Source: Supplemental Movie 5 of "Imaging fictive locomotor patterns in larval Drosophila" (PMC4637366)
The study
The authors image motor activity in the isolated central nervous system of third-instar Drosophila larvae with a calcium indicator, and compare its patterns with body movements of intact, freely crawling larvae.

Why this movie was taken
It belongs to the behavioural part. An intact third-instar larva crawls on thin agarose in an inverted dish, so the ventral cuticle and its denticle bands (pigmented rows of hairs near the abdominal segment boundaries) are visible. This is not fluorescence imaging. Three panels, left to right: Raw; Overlay, with coloured dots on the tracked points on both sides; Tracking, the dots alone on black. Dots were placed by manual tracking of denticle bands; colours only distinguish points, and some repeat. The distance between adjacent bands measures segment length. Filming in these experiments was at 30 Hz; a clock in seconds is printed at top left. The movie may join more than one clip, with the clock restarting. Strain (Oregon R or OK371-GCaMP) and scale bar length are not stated for this movie. In some experiments a dental floss filament was tied around the thorax; whether any larva here was treated is unsure.

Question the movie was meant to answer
How do the lengths of the body segments change over time, along the body and on the left and right sides, as a larva crawls?

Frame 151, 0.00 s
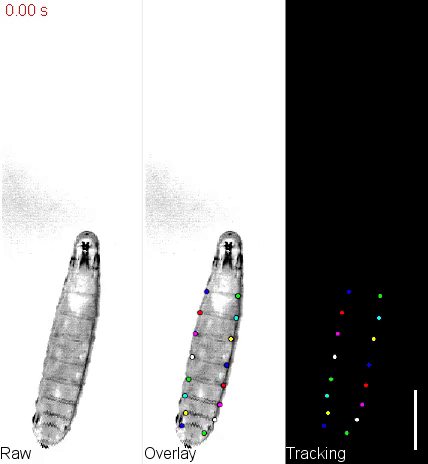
The system is the segmented, muscular body wall of an intact third-instar Drosophila larva, seen from its ventral side. Each abdominal segment carries a repeated set of muscles on the left and right, attached to the cuticle and driven by motor neurons in the ventral nerve cord. The larva has no rigid skeleton, so its muscles work against body fluid and flexible cuticle: when one segment shortens, others can be stretched or pushed along. From other work, forward crawling is known to use contraction waves running from tail to head, and backward crawling uses waves in the opposite direction; bends come from left-right differences. The denticle bands grip the substrate and here also mark the segments, so eight tracked points per side give seven segment lengths to compare along the body and across the midline.

The larva is extended and nearly straight, its dark mouthparts marking the head end. Mid-abdominal segments are long on both sides, while the last few are shorter and their denticle bands sit close together. The rear segments may therefore be contracting, as at the start of a forward wave, but posterior segments may also simply be shorter at rest. One frame cannot separate these or show a direction of travel.

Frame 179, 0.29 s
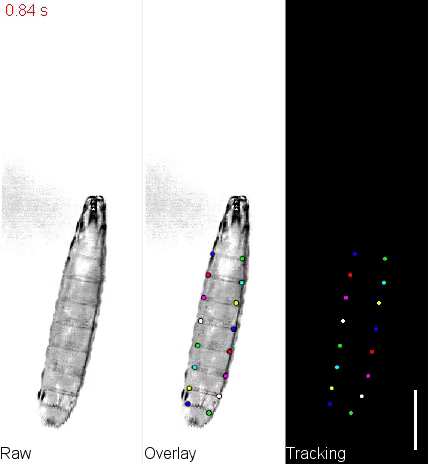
The larva completes almost one forward crawling stroke: a contraction wave runs from tail to head. By the printed clock, shortening moves from the rear segments at 0.00 s, through mid-abdomen by 0.30 s, to the front of the abdomen by 0.54–0.66 s, about 0.1 s per segment. Segments behind it lengthen again, including the rear ones, so their shortness in the first frame was indeed contraction. Left and right shorten nearly together, keeping the body straight; motor neurons on both sides are probably recruited segment by segment.

The tail advances early, then holds its place while the wave passes forward. At 0.66 s the head is blunt and its mouthparts are drawn back; by 0.84 s it has thrust forward as the tail advances and the last tracked segment shortens, starting the next wave. This head–tail coupling fits the "visceral piston" known from other work, in which the gut slides forward with the tail, but fluid pressure could also contribute.

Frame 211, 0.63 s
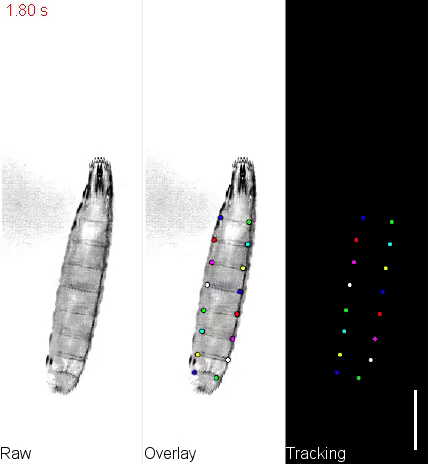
The larva makes a second complete forward stroke, ending near its starting posture about 0.96 s later and roughly 15% of a body length further on. By the printed clock, shortening is in the last three or so segments at 1.02 s, the middle of the abdomen at 1.32 s and the most anterior tracked segments at 1.50–1.62 s, while the rear segments have re-lengthened by 1.32 s. Several neighbouring segments are short at once, so successive motor neuron pools are probably active in overlapping bursts. Left and right again shorten nearly in step, and the body stays straight.

From 1.02 to 1.62 s the tail holds its place as the wave passes. By 1.80 s both ends have jumped forward, the head extending as the tail advances, yet the mid-abdominal bands stay put. Movement at both ends around a stationary wall supports internal transmission, by sliding gut or fluid pressure, and its recurrence suggests that it is a regular part of the cycle.

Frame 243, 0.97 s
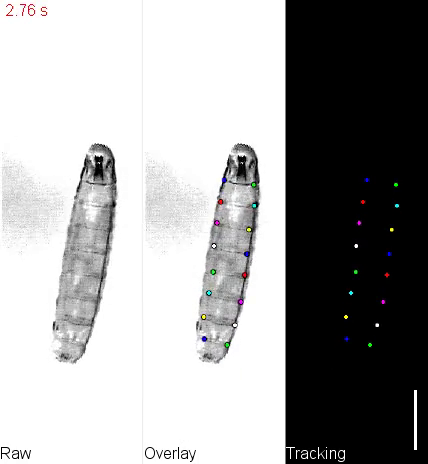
The larva carries out a third forward stroke, and this time the frames catch the contraction wave leaving the abdomen for the thorax. By the printed clock, shortening is in the last few segments at 1.98 s, mid-abdomen at 2.28 s and the first tracked segments at 2.58 s, again nearly in step on left and right. At 2.76 s all tracked segments have re-lengthened, while the thorax is compressed, its first tracked bands close behind the mouthparts. Thoracic motor neurons have probably just fired.

From 2.10 to 2.58 s both head and tail hold nearly still as the wave passes between them, so shortening in some segments is matched by lengthening of others, as expected of a fluid-filled body with anchored ends. The tail starts forward again by 2.76 s, before the head is fully extended. At 1.80 s, one 0.96 s interval earlier, the head already was extended, so this cycle is slightly slower.

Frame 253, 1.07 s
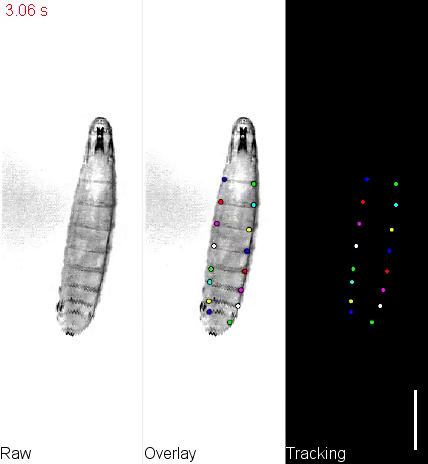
The larva passes from its third stroke into a fourth: the thorax re-extends, then a new contraction wave builds at the tail. By the printed clock, over half of the head's advance is done by 2.82 s and all of it by 2.94 s, while the tail has covered only a small part of its path at 2.82 s and is still advancing at 3.06 s. The first tracked bands stay put, so the lengthening lies in the narrowing thorax and head.

This order refines my earlier piston reading: the body briefly elongates, so the tail's advance alone cannot account for the head's thrust. Relaxing thoracic muscles and fluid pressure probably contribute; gut movement is not resolved here.

The last segments shorten from 2.82–2.94 s, and by 3.06 s the rear three are short on both sides, while the anterior ones change little. Left and right differ slightly, but no more than manual dot placement could explain. Posterior motor neurons are probably firing while the front anchors.

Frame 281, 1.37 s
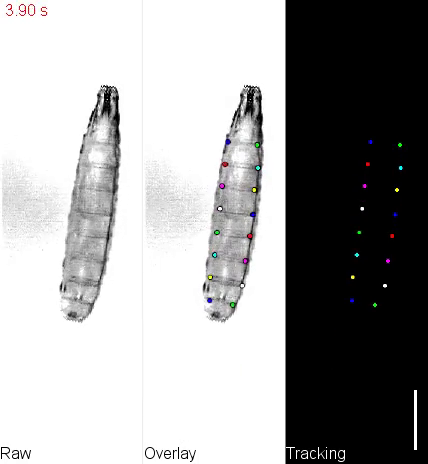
The larva carries its fourth forward wave from tail to thorax and begins the next head thrust. By the printed clock, shortening spreads from the rear three segments at 3.06 s through mid-abdomen at 3.30 s to the anterior segments at 3.48 s, leaving only the first tracked segment short at 3.66 s and the thorax compressed at 3.78 s. Left and right stay nearly in step, so motor neuron pools are probably recruited in sequence on both sides.

Each band steps once and then holds: the last has done most of its step by 3.18 s, while the first waits until after 3.30 s. The bands' toothed edges probably reflect interlacing, and so mark moving cuticle.

From 3.78 to 3.90 s the head moves much further than the tail as the thorax narrows and lengthens, again favouring thoracic relaxation and fluid pressure over tail-driven thrust alone. Tracked segments are now almost uniformly long. The tail is advancing, but the next wave has barely reached them.

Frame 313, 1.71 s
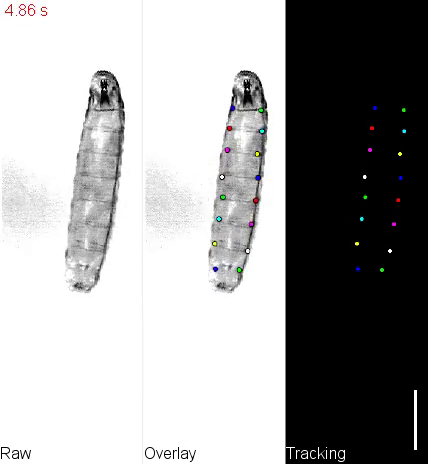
The larva completes a fifth forward wave and stops just short of the next head thrust. By the printed clock, the rear tracked segments are short at 4.26 s, mid-abdomen at 4.38 s, more anterior segments at 4.50 s and the first tracked segment at 4.74 s, left and right nearly in step. By 4.86 s that segment has largely re-lengthened and the thorax is compressed, with the first band just behind the mouthparts. The thorax was already shortening at 4.74 s, so thoracic and anterior abdominal motor bursts probably overlap.

The head reaches a little further forward between 4.02 and 4.26 s, as the rear segments contract and the first bands barely move. Fluid displaced from the rear could help extend it. Head and tail then hold nearly still until 4.74 s.

Thoracic compression recurs at 2.76, 3.78 and 4.86 s, and every band has moved about 14% of body length since 3.90 s, suggesting a regular central rhythm near one stroke per second.

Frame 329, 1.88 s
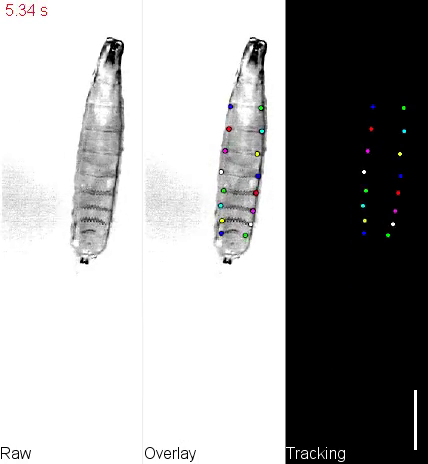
The larva starts a sixth forward stroke: the thorax re-extends, then a new contraction wave builds from the tail. By the printed clock, the head covers most of its advance between 4.86 and 4.98 s while the tail moves only slightly, so the body again elongates first, as expected if relaxing thoracic muscles let pressurised fluid push the head out. The tail then advances steadily to 5.34 s.

The head's reach has two steps. At 5.10 s it is blunter, with the mouthparts drawn back; by 5.22 s it has narrowed and reached further, and by 5.34 s its tip tilts to one side. This may be head and mouth-hook muscles searching for a hold, helped by fluid displaced from the shortening rear.

Shortening spreads from the last two segments at 5.10 s to about four by 5.34 s, with small left-right differences within dot-placement error, while the anterior bands stay anchored. Several posterior motor pools are therefore probably active together, about 0.5 s after thoracic compression, as in the previous stroke.

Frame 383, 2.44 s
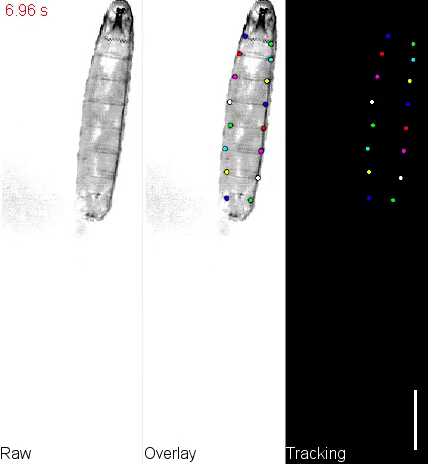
The larva finishes its sixth forward wave and runs a complete seventh, ending again with a compressed thorax. By the printed clock, the sixth wave leaves the rear segments after 5.34 s, is in the mid- and anterior abdomen at 5.58 s and at the first tracked segment at 5.88 s. The seventh follows this order from 6.18 to 6.96 s, left and right nearly in step. Thoracic compressions now recur every 1.02–1.08 s, and each band moves about one-sixth of a body length per cycle, supporting a steady central rhythm.

The head has made most of its advance by 6.18 s, while the tail has made little more than half and only the last tracked segment is clearly short.

The dark posterior spiracles project at 5.34–5.58 and 6.42–6.66 s but are hidden at 5.88 and 6.96 s, while the last tracked segments are still long. Terminal muscles are probably already tucking or lifting the tail as the thorax contracts, so the next cycle may begin before the previous wave ends. Simple tilting of the tail could look similar.

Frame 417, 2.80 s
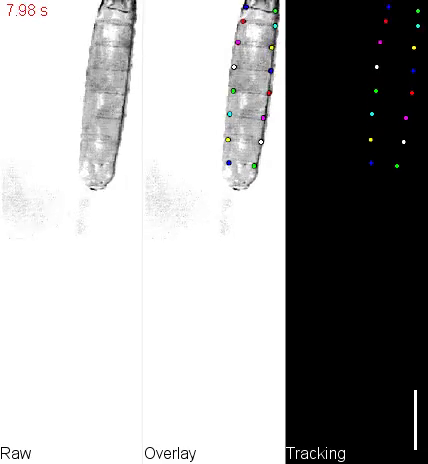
The larva runs an eighth forward wave at the same tempo, with its thorax and mouthparts leaving the field after 6.96 s, so this head thrust cannot be followed. By the printed clock, the last tracked segment is short at 7.14 s, the rear three at 7.26–7.50 s, mid-abdomen at 7.62 s and the anterior segments at 7.80 s. By 7.98 s only the first remains clearly short, while those behind are almost uniformly long. Left and right again shorten nearly together, so motor neuron pools are probably still recruited in overlapping sequence on both sides.

The last band completes its step by 7.50 s and then holds, whereas the first barely moves until after 7.62 s. The larva thus anchors its front early and its rear late.

Until 7.20 s the tail end shows only a dim patch inside its outline. The paired posterior spiracles then sharpen at its edge and project clear of it by 7.38–7.44 s, as the last tracked segment reaches its shortest. This favours a tail end that is lifted or tucked while it advances and extended again as it is set down, though a slight roll or tilt could contribute.

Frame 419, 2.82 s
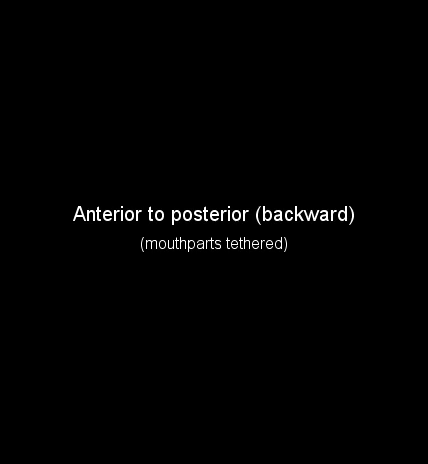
The forward sequence ends here with its eighth wave still at the front of the abdomen, so its passage into the thorax is not seen. No larva is visible now. A title announces anterior-to-posterior, backward waves with the mouthparts tethered, so the next clip is a different condition and its timing cannot be read as a continuation of this one.

From other work, backward crawling uses largely the same body-wall muscles and motor neurons, recruited from head to tail, and it can be triggered by touch to the head. The tether may therefore promote backward waves through head sensory input, though that is my guess. It also holds the end that would otherwise be pulled rearward, so it could alter segment lengths and speed as well as limit travel. Any difference from the forward strokes could come from wave direction, mechanical load or both.

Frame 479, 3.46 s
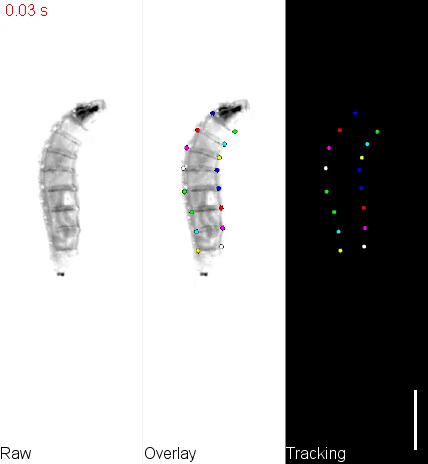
The larva in the new, mouthpart-tethered clip begins with its front end bent sharply to one side, a left-right difference the straight forward crawler never showed. On the inside of the bend the first three tracked segments are about a third shorter than on the outside and the fourth about a fifth shorter, while the rear three are nearly equal on the two sides. The bend therefore belongs to the thorax and anterior abdomen.

One-sided motor neuron activity in those segments would shorten the inner wall in this way, and in freely moving larvae such anterior bending is known from turning and head sweeps. The tether could instead hold the head at an angle and fold the wall passively, and both may act together.

The clock has restarted, at 0.03 s, so this is a single starting posture. The rear segments are fairly uniform, with the posterior spiracles visible at the tail tip, but the short inner anterior segments cannot yet be called the start of a backward wave.

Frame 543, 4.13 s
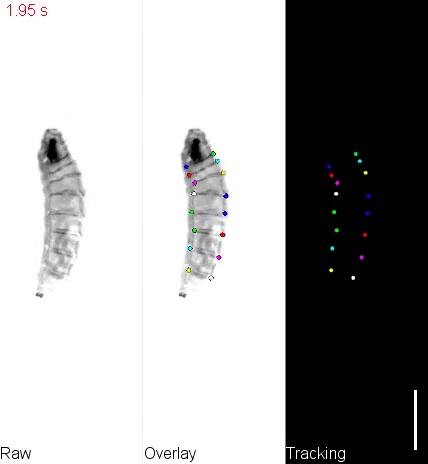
The larva runs one complete backward stroke and starts a second, with contraction now travelling from head to tail. By the printed clock, shortening is clear on both sides in the first two tracked segments at 0.33 s, centres on the fourth and fifth at 0.69 s and reaches the last two at 0.99 s, about 0.1 s per segment, much as in forward waves. The inner shortening at 0.03 s was thus probably bending combined with the wave's onset.

The tail holds while the wave crosses the front and middle, starts back at about 0.8 s while the rear segments are still shortening, and stops near 1.4 s once they have re-lengthened. Almost at once the head begins to withdraw, so there is little rest between the two: by 1.65 s the thorax is shorter, and by 1.95 s the first three segments are short, roughly 1.6 s after the first wave was there. The slower rhythm could reflect direction, tether load or head sensation.

The middle wave is nearly symmetric, but the front now bends to the opposite side, with the third segment about half as long on the inside. Asymmetric anterior motor activity is likely, although the tether could also deflect the head.

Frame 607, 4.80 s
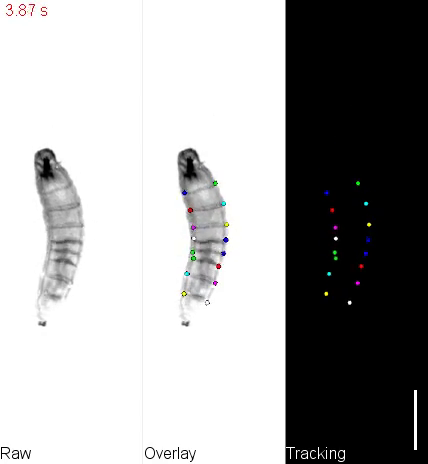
The larva finishes its second backward wave and carries a third to mid-abdomen. By the printed clock, shortening centres on the third and fourth tracked segments at 2.25 s and the last two at 2.61 s. At 2.91 s every tracked segment is long, and only by 3.21 s is the first clearly short again. Cycles take about 1.6 s although waves still cross a segment in roughly 0.1 s. The extra time therefore lies mainly between one wave's end at the tail and the next one's peak at the front, nearly 1 s, and it is filled by the tail's step and a slow head withdrawal rather than by rest. Slow recruitment of the anterior motor pools or tether load could cause this.

The tail tip moves back from about 2.5 to 3.0 s, at first while the last segments are still short, then holds. The head begins to withdraw at about 2.9 s, before the tail stops, and continues to 3.51 s. After each withdrawal it gives back about a quarter of its retreat as the front re-lengthens. Both ends still shift by about one-seventh of a body length per cycle, close to the forward strokes, so the tether does not hold the mouthparts fixed as I had supposed.

The front bends to the same side as at 1.95 s, and the inner wall is shorter, also at mid-abdomen by 3.87 s. The bands themselves fan out across the bend, so this is more than dot placement; it could reflect sustained one-sided motor drive or tether pull.

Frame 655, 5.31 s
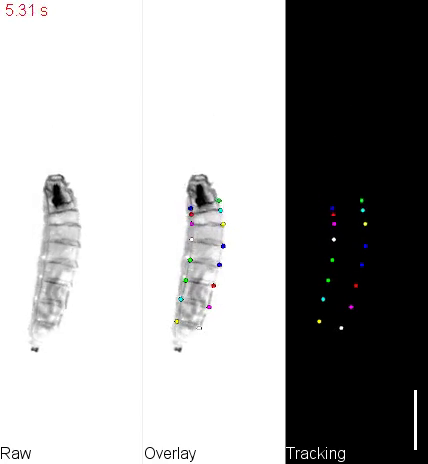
The larva completes its third backward wave and begins a fourth. By the printed clock, shortening is in the last two tracked segments at 4.11 s and only the last at 4.35 s, and all have lengthened by 4.59 s. The tail tip steps back from about 4.1 to 4.8 s, mainly after 4.35 s as that last segment re-extends, while the anterior bands hold.

The next wave starts ahead of the tracked points. From about 4.45 s, with the tail still stepping, the head draws back, and between 4.59 and 4.83 s the thorax shortens by about a fifth; then the first segment is clearly short at 5.07 s and the second at 5.31 s. The time between abdominal waves is thus again taken up by tail movement and thoracic contraction, and the cycle is still about 1.6 s.

The inner wall again shortens first, by roughly 0.15 s in the first segment, and further. At mid-abdomen that difference nearly vanished once the wave had passed, so it probably reflects uneven contraction, through asymmetric motor drive or load, more than misplaced dots.

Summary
The larva crawls by sending contraction waves through a fluid-filled, segmented body wall, probably as motor neuron pools on both sides are recruited segment by segment. In the forward clip (clock 0.00–7.98 s) it made seven complete tail-to-head strokes and most of an eighth. They came about once a second, crossed a segment in roughly 0.1 s and carried each band about one-sixth of a body length, close to values from other third-instar larvae [PMC9199175]. Each stroke ended with thoracic compression (2.76, 3.78, 4.86 s), then a head thrust while the tail advanced.

In the second clip (0.03–5.31 s), titled as mouthpart-tethered, waves ran from head to tail. The larva completed three and began a fourth, about every 1.6 s. After the first, each began with head withdrawal and thoracic shortening as the tail finished its step. The head still moved rearward, so the tether did not fix it in place. The front was often bent, and the inner wall shortened more.

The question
The movie answers this clearly for wave order and partly for left-right differences. In forward crawling, segments shorten in turn from tail to head, to roughly half their extended length, and then re-lengthen: the rear ones are short at 3.06 s, mid-abdomen at 3.30 s and the first tracked segment at 3.66 s. Several neighbours are short together (about four at 5.34 s). Left and right shorten with no measurable delay and differ by only about a tenth in length. In backward crawling the order reverses: in the first wave the anterior segments are short at 0.33 s, the middle at 0.69 s and the last at 0.99 s. Bending makes anterior lengths unequal, as at 0.03 and 5.31 s; the first three segments differ between sides by a fifth to a third on average. Manual dots, few waves and the tether limit finer comparison of sides and directions; thoracic lengths were not tracked.

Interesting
First, the head thrust outpaces the tail (3.78–3.90, 4.86–4.98 s), so the body briefly elongates. Relaxing thoracic muscles may let internal pressure extend the head, alongside any gut piston; transverse muscles squeezing the fluid between waves have also been proposed to help [PMC10409504]. The timing is well supported, the mechanism less so. Imaging the gut and body-wall muscle calcium together, or silencing thoracic motor neurons, would test it.

Second, the posterior spiracles disappear from ventral view in every forward stroke as the wave leaves the front of the abdomen (3.66, 5.88, 6.96 s), before the last tracked segments shorten, and re-emerge as the last one reaches its shortest. Terminal muscles may start the next cycle before the old wave ends. The timing is firm, but I am only moderately confident in the cause, since tail tilt could look similar. Side-view filming with terminal muscle calcium imaging would help.

Third, backward waves take only slightly longer to cross the tracked segments (0.6–0.8 s, against about 0.5 s forward), but the time from one wave's end to the next one's arrival at its starting end nearly doubles, from about 0.5 to 0.9–1.0 s. That time is filled by tail stepping and slow head withdrawal, not rest. Forward crawlers are known to change speed largely by varying the time between waves [PMC10409504], so the start of a wave may be controlled separately from its spread. Confidence is low to moderate, because direction and tether are confounded. Comparing untethered backward crawling, tethered forward crawling and isolated nervous systems would separate them.

